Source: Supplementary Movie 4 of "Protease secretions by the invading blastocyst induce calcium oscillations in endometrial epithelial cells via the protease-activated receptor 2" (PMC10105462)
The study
The authors ask how cells of the uterine lining sense proteases, such as trypsin, released by an early embryo, using calcium imaging of mouse and human endometrial cells and of excised mouse uterus.

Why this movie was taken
It belongs to a set of ex vivo recordings of uterine pieces from non-pregnant mice, kept in trypsin, a receptor agonist (2-furoyl-LIGRLO-NH2) or bath solution alone. This one is probably the recording without calcium in the external solution; whether a stimulant was also present is not stated. GCaMP3 (green, brighter when calcium rises) is expressed in progesterone-receptor-expressing tissues, including the uterine epithelium. The uterus was opened lengthwise and placed inner lining towards the objective; spinning-disk microscope, 10x air objective. Single panel. Frame interval, duration and scale are not given; many frames are repeats.

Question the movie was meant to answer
What does the calcium signal in the uterine tissue do over time when external calcium is left out?

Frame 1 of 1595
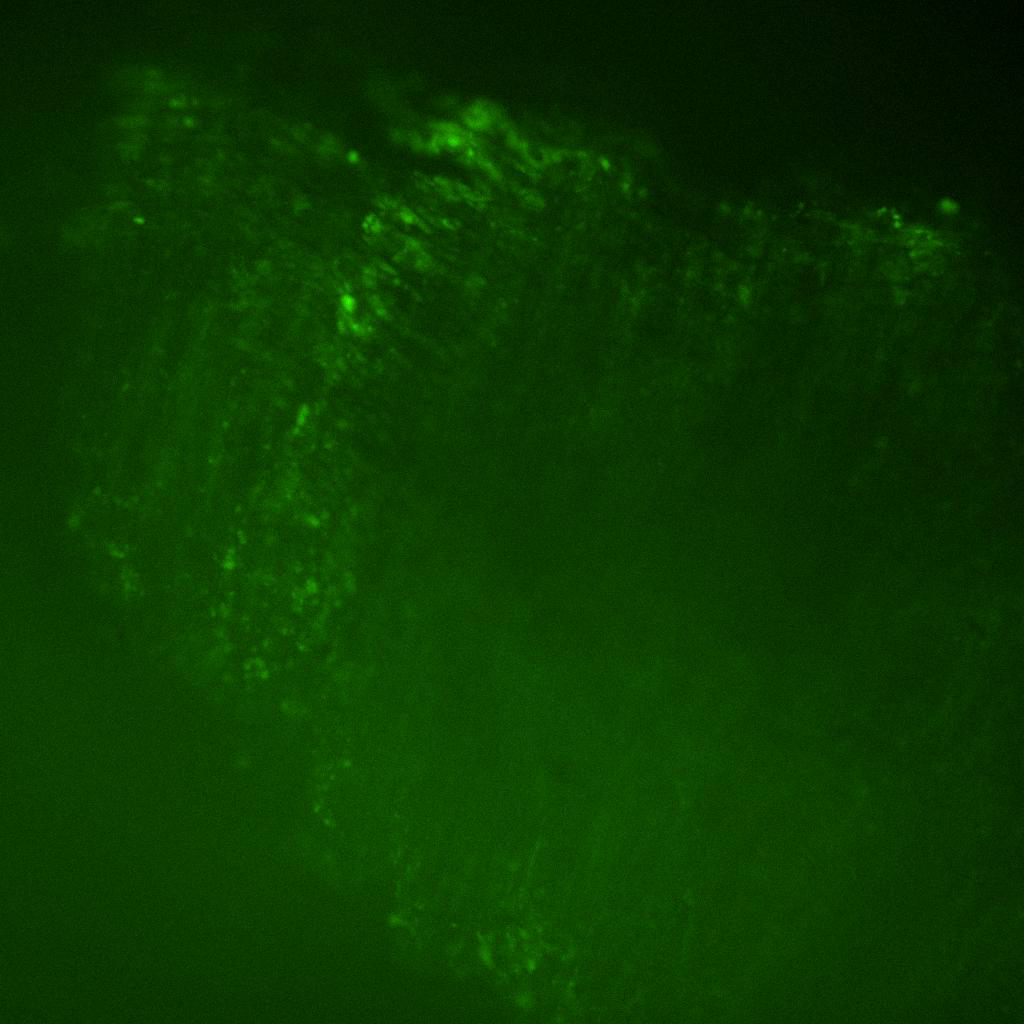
The tissue is a strip of mouse uterus, opened so that its luminal epithelium, a single cell layer that would meet an embryo, faces the objective. Beneath it lie glands and stroma, then the smooth muscle of the myometrium. Muscle also expresses the progesterone receptor, so it may carry GCaMP3 too. In other work, trypsin cleaves the receptor PAR2, which couples through Gq and phospholipase C to make IP3, releasing calcium from the endoplasmic reticulum. Entry from outside then sustains the signal and refills the stores, while myometrial contraction relies largely on entry through voltage-gated channels. Leaving out external calcium, if that is the condition here, tests how much signalling the stores can support alone.

At this moment most of the tissue reports low calcium, with only a dim, diffuse GCaMP3 signal across its centre. Brighter cell-sized spots and clusters gather along the margins and an apparent fold, probably epithelial cells. These may hold higher calcium, express more sensor, be injured by cutting, or simply lie in focus. Fine parallel streaks elsewhere suggest aligned smooth-muscle bundles or stretched folds. A single frame cannot separate resting brightness from activity; that needs cells that brighten and fade over time.

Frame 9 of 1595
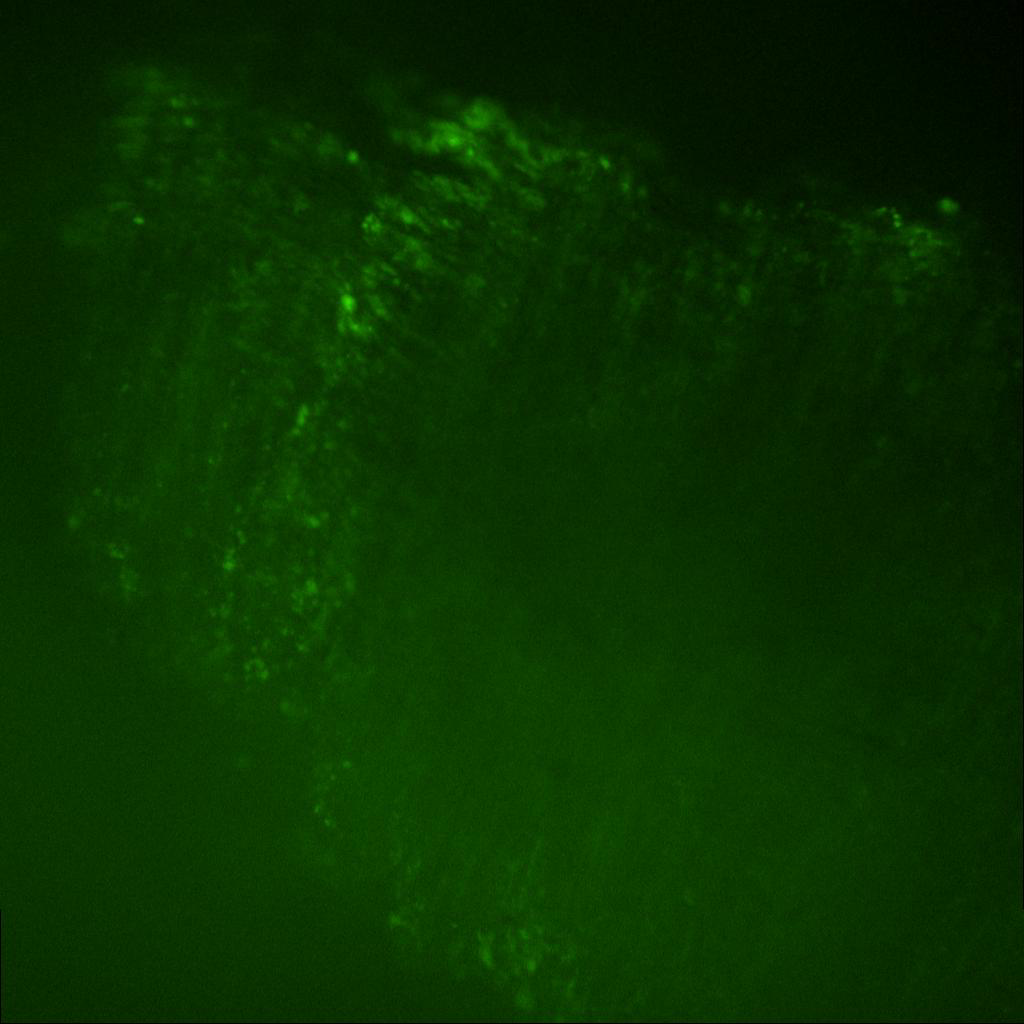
No cell or group of cells fires a calcium transient in this interval. The bright epithelial-looking cells along the fold and margins keep the same pattern and nearly the same GCaMP3 brightness, so their signal looks more like a steady state (high sensor level, sustained calcium or injury) than a brief pulse.

What does change is the diffuse signal over the central tissue, which fades modestly and without a travelling front. Calcium may be settling in deeper, out-of-focus cells, possibly muscle, as entry from outside is lost or an earlier rise ends. However, the area beyond the tissue edge dims too, so scattered light, bleaching of background fluorescence or a change in illumination could explain it equally well. The fade alone is therefore not evidence of store depletion.

The folds and streaks keep their spacing, so no local contraction is evident, although blank borders suggest the frames were aligned, which could hide movement of the whole piece.

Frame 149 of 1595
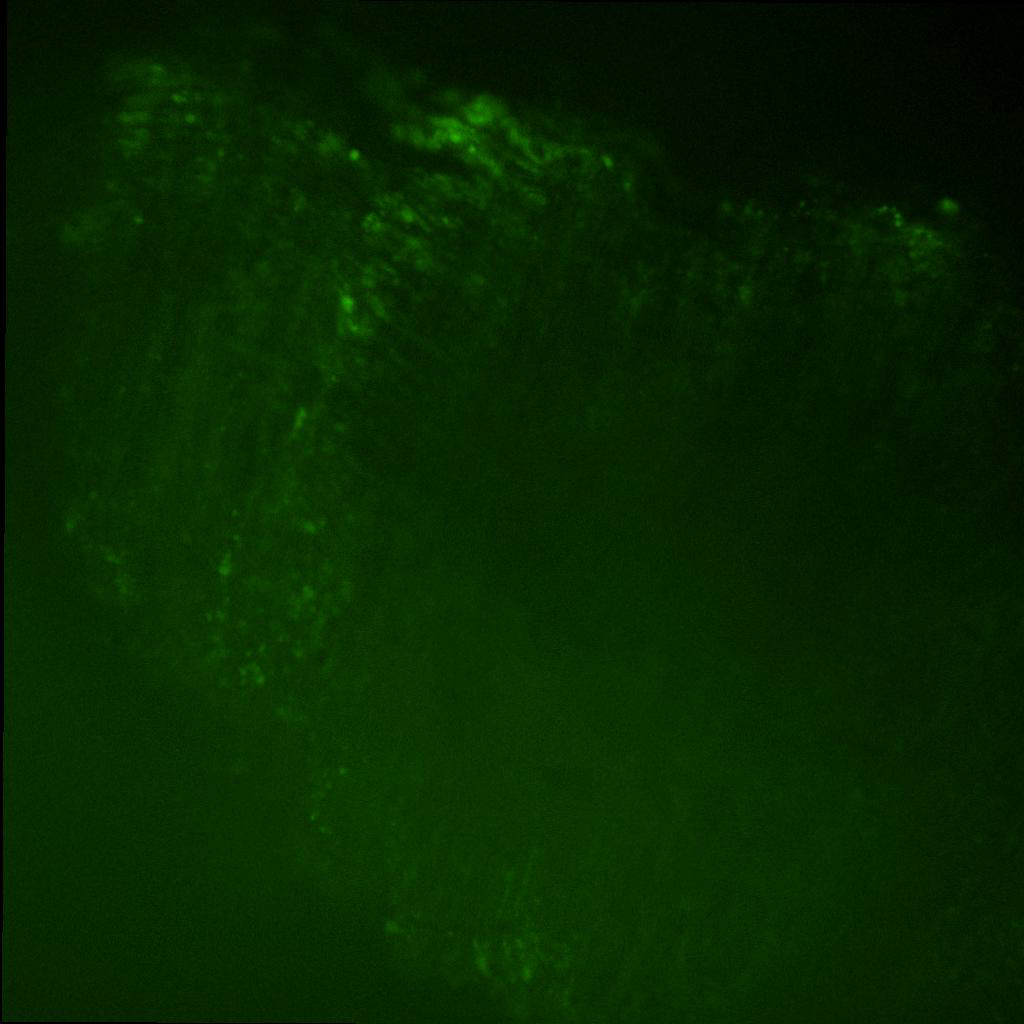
The uterine tissue is mostly quiet, but one of its cells now fires. About midway between the upper and lower folds, along the ridge of epithelial-looking cells, a single cell brightens severalfold above its local surroundings near frame 82 and is back to its starting level by about frame 100, while its neighbours stay steady. A change of focus or illumination would have changed them together, so this is probably a brief calcium rise. In other work, human uterine epithelial cells given trypsin without external calcium still produce one store-driven transient (PMC8381647), but nothing here shows what triggered this cell, and no wave spreads from it.

The rest of the tissue drifts slowly downward in GCaMP3 signal. The brightest cells along the upper fold hold their contrast, whereas those just below it and along the lower fold become less distinct. Calcium may be falling in some cells as entry is lost, but settling through the focal plane, bleaching or falling background remain likely because the bath outside the tissue darkens too.

The lower fold also shifts away from the upper one, by nearly two percent of their separation. The muscle may be relaxing as its calcium supply declines, though tilting or passive settling would look similar.

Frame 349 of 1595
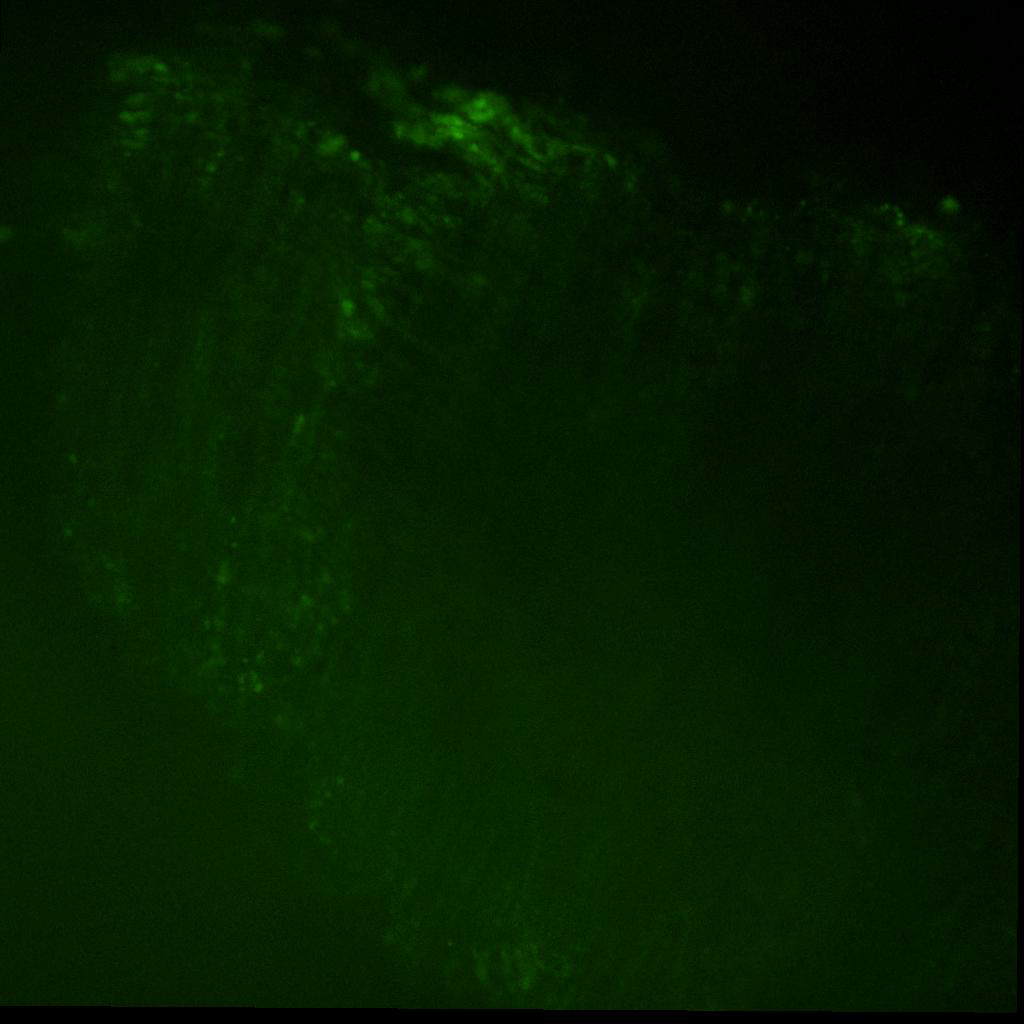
Several uterine cells now fire brief calcium transients, one at a time, while the tissue around them keeps fading. A spindle-shaped cell near the outer margin roughly triples its local GCaMP3 signal around frame 166 and recovers within about 20 frames. The ridge cell midway between the folds, active earlier, fires again near frame 280, more weakly. A cell just below the upper fold flashes near frames 253 and 337, and a tiny spot beneath the outer margin flashes near frame 295. Their neighbours do not brighten with them, so focus or lighting is an unlikely cause. Repeated firing needs stores that still hold calcium, or some calcium remaining outside. No wave links the cells.

The diffuse signal continues to fall, but the bath darkens alongside, so bleaching or falling background could account for much of it. The upper-fold cells hold their contrast while the cells just below them lose about a third of theirs. The persistent ones may be injured, calcium-loaded or rich in sensor, or simply remain in focus.

The lower fold creeps nearly another two percent away from the upper one, while the spacing across the tissue hardly changes. This directional stretch fits slow muscle relaxation, though tilting or settling remains possible.

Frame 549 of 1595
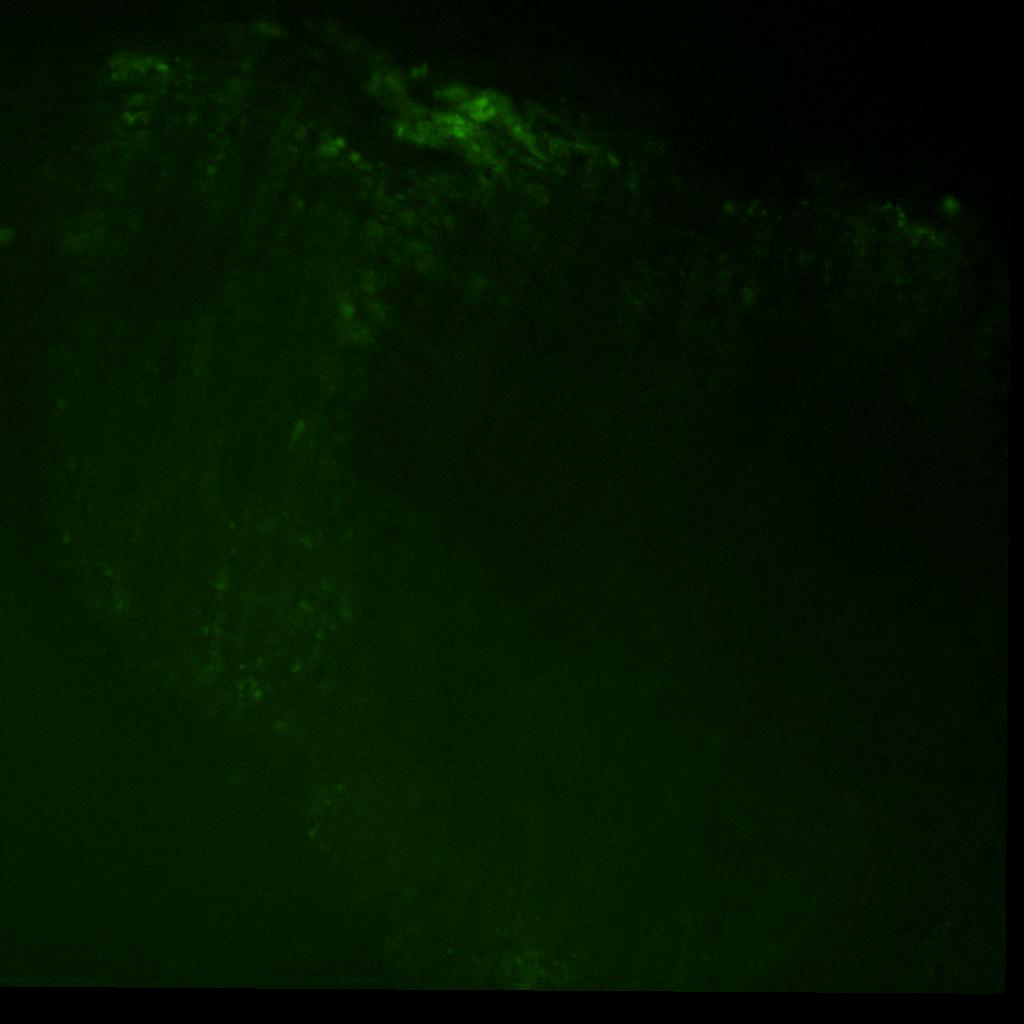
Epithelial-looking cells along the ridge below the upper fold keep firing, and some now fire together. The cell just below the upper fold flashes again near frames 430 and 490. A brighter neighbour flares near frame 439. Further down the ridge, a small cluster lights up near frame 484, followed within about ten frames by an adjoining cell, and all have faded by about frame 515. This short local spread suggests that a signal passes between neighbours, perhaps through gap junctions or released ATP, but it dies out within a few cells and no wave crosses the tissue. If external calcium is absent, stored calcium would have to supply these rises; residual calcium in the bath is the alternative.

Between events the tissue goes on dimming. Patches below the upper fold and along the lower fold become fainter, while the upper-fold cells nearly hold, as does the rounded cell at the outer margin. Bleaching alone does not easily explain that contrast, though selective loss of focus could, and the bath still darkens too.

The lower fold creeps about another one and a half percent away from the upper fold, with no pulse or rebound. Slow muscle relaxation fits, as does passive settling or tilt.

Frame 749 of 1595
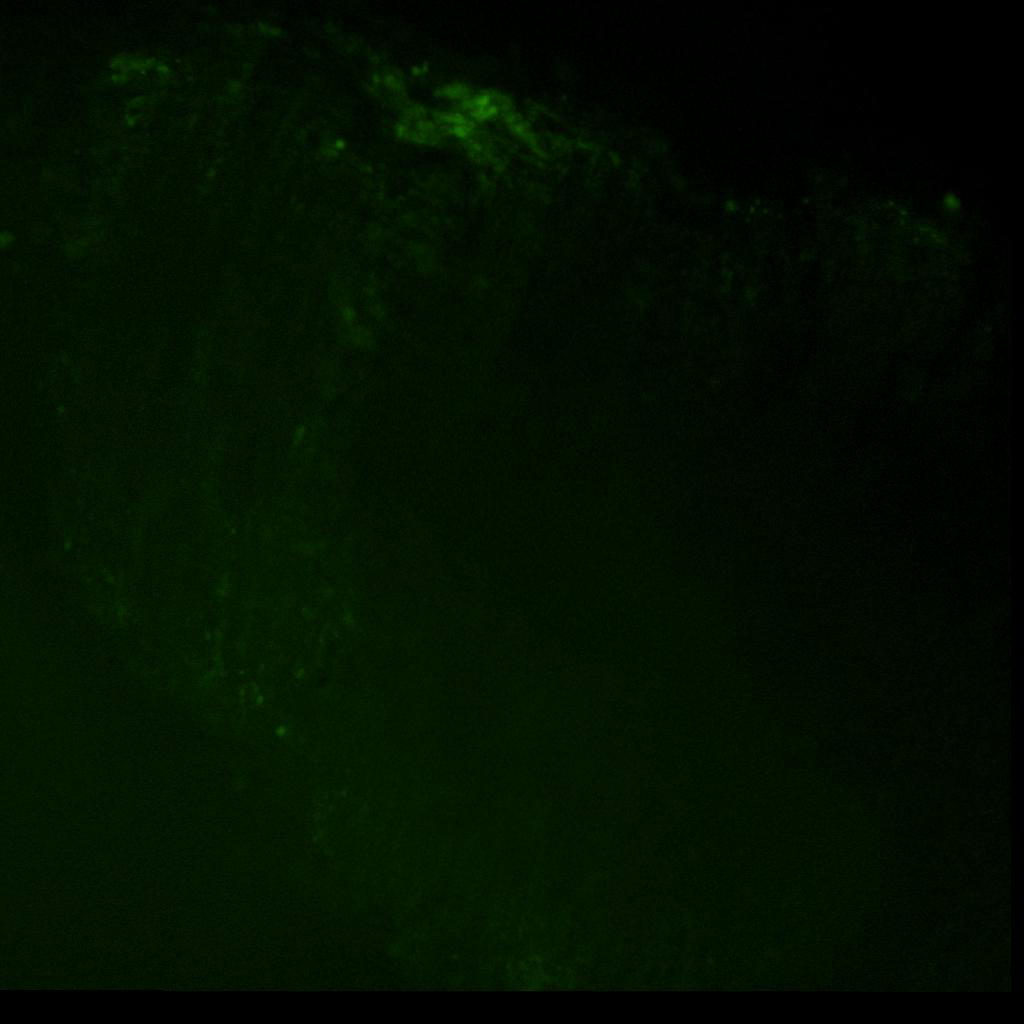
Single uterine cells still fire, but the events are scattered and mostly weak. The repeatedly active cell just below the upper fold flashes near frame 592, the tiny spot beneath the outer margin near frame 652, and another ridge cell near frame 706. The midway ridge cell gives only a faint event near frame 640, continuing the decline in its flashes. Stores that run down without refilling would weaken repeated rises in this way, but bleaching also shrinks each flash, so the cause stays open. No wave forms.

Diffuse signal from the central tissue fades gradually, and patches below the upper fold and near the outer margin fade too. The upper-fold cells dim by about a sixth but retain much more contrast than the cells below them, consistent with injured, calcium-loaded or sensor-rich cells.

At the lower fold's edge, one cell behaves differently: it becomes brighter and more compact from about frame 600, roughly doubling its contrast by the end, while many cells nearby dim. It may be a cell losing calcium control, but so slow a change without recovery also fits a cell coming into focus.

The lower fold creeps about another one percent away from the upper fold, which fits slow muscle relaxation or passive settling.

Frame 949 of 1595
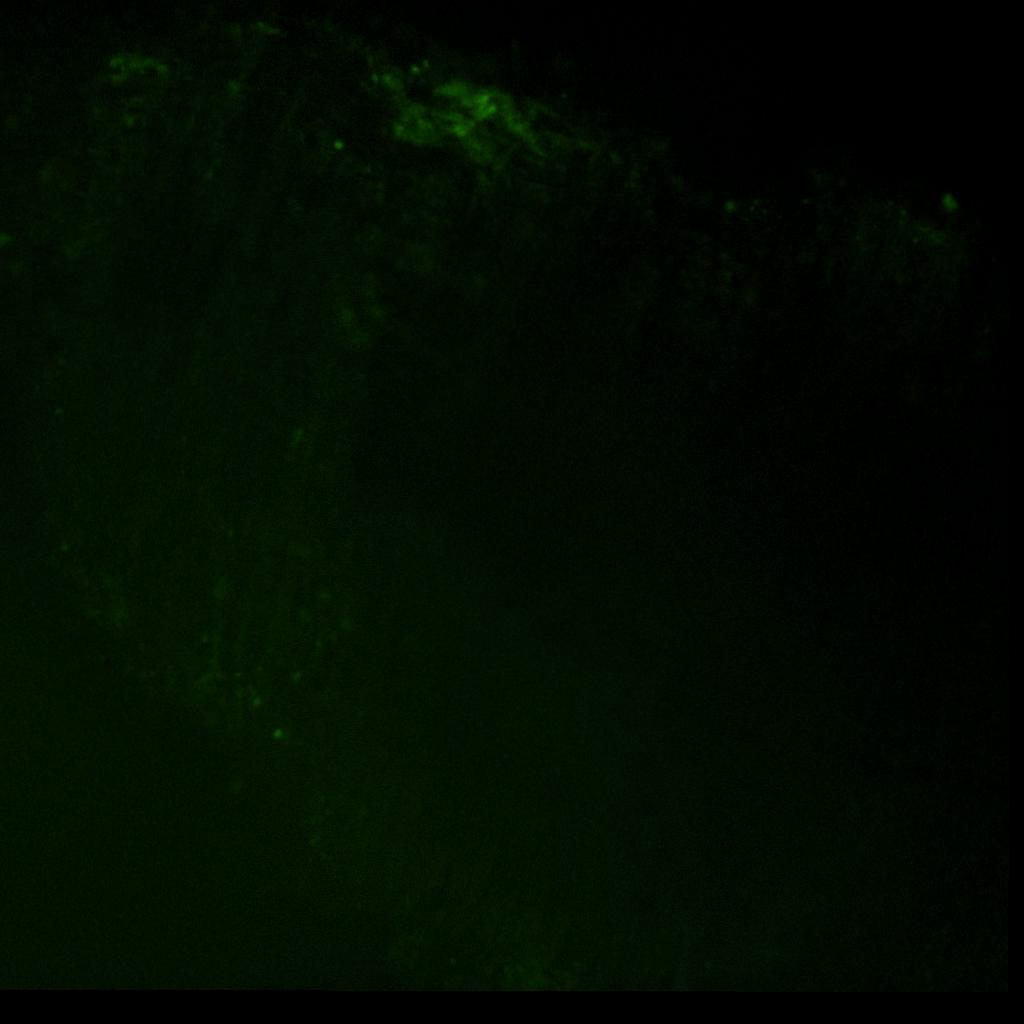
The uterine piece keeps dimming, but a few of its cells still fire. The ridge cluster that lit up earlier has one cell flash near frame 832, the active cell just below the upper fold flashes near frame 847 after a long silence, and the tiny spot beneath the outer margin flashes near frame 940. Each lasts only a few to about twenty frames and stays local. These cells therefore can still raise calcium late in the recording, although the active cell now does so less often than before. That fits slow refilling of stores with little entry, but changes in stimulation or injury could do the same.

Diffuse GCaMP3 signal fades further, and the bright upper-fold cells now lose about a fifth of their contrast, close to the loss of the cells below them. Over this stretch their fading no longer separates them from their neighbours, so bleaching or general background loss could account for it.

The compact cell at the lower fold's edge brightens slightly to a plateau and does not pulse. That argues against a brief store release there, but not against sustained high calcium or a cell that has come into focus.

The lower fold moves well under one percent further from the upper one. Muscle relaxation may be nearing its end, though passive settling would also slow.

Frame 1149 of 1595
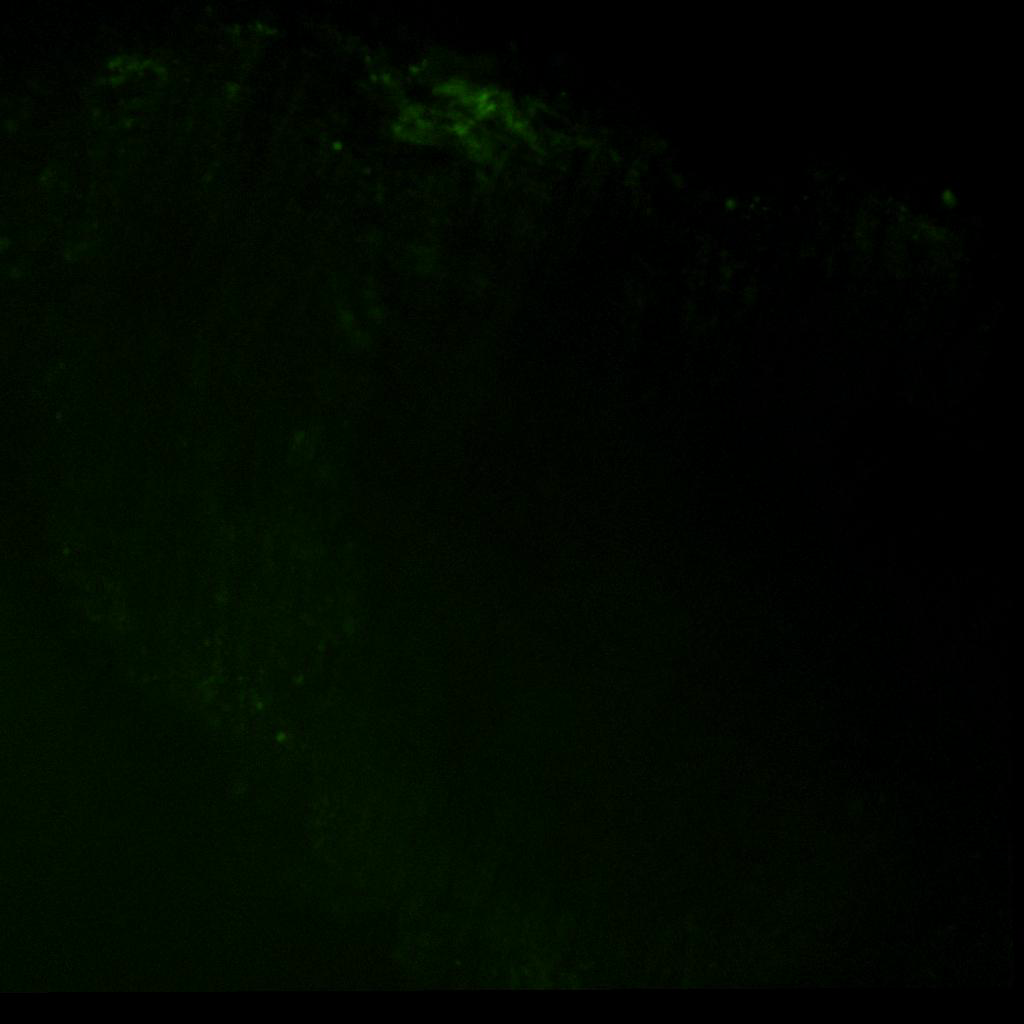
Isolated cells of the uterine ridge still fire, though weakly and rarely. The cell just below the upper fold flashes near frame 1030, the ridge-cluster cell near frame 1096 and the tiny spot beneath the outer margin near frame 1117. Their flashes are smaller than their strongest earlier ones, as run-down stores or a bleached sensor would both produce. They do not recruit neighbours, and no wave crosses the tissue.

The persistently bright cells lose some GCaMP3 signal: the upper-fold group drops by about an eighth and the compact cell at the lower fold's edge by slightly less. These cells may be losing calcium or leaking sensor, but slow defocus with bleaching explains it as well. The upper-fold group and the rounded cell at the outer margin still stand out, so they remain probable injured or sensor-rich cells.

The diffuse signal drops again, but the bath beside the lower fold darkens nearly as much as the tissue, so much of this loss is background rather than calcium.

The cells also shift together as in a slight rotation, and the blank border tilts similarly, implicating frame alignment. The folds separate by only about another half percent, so the earlier readings of slow muscle relaxation should be held more loosely.

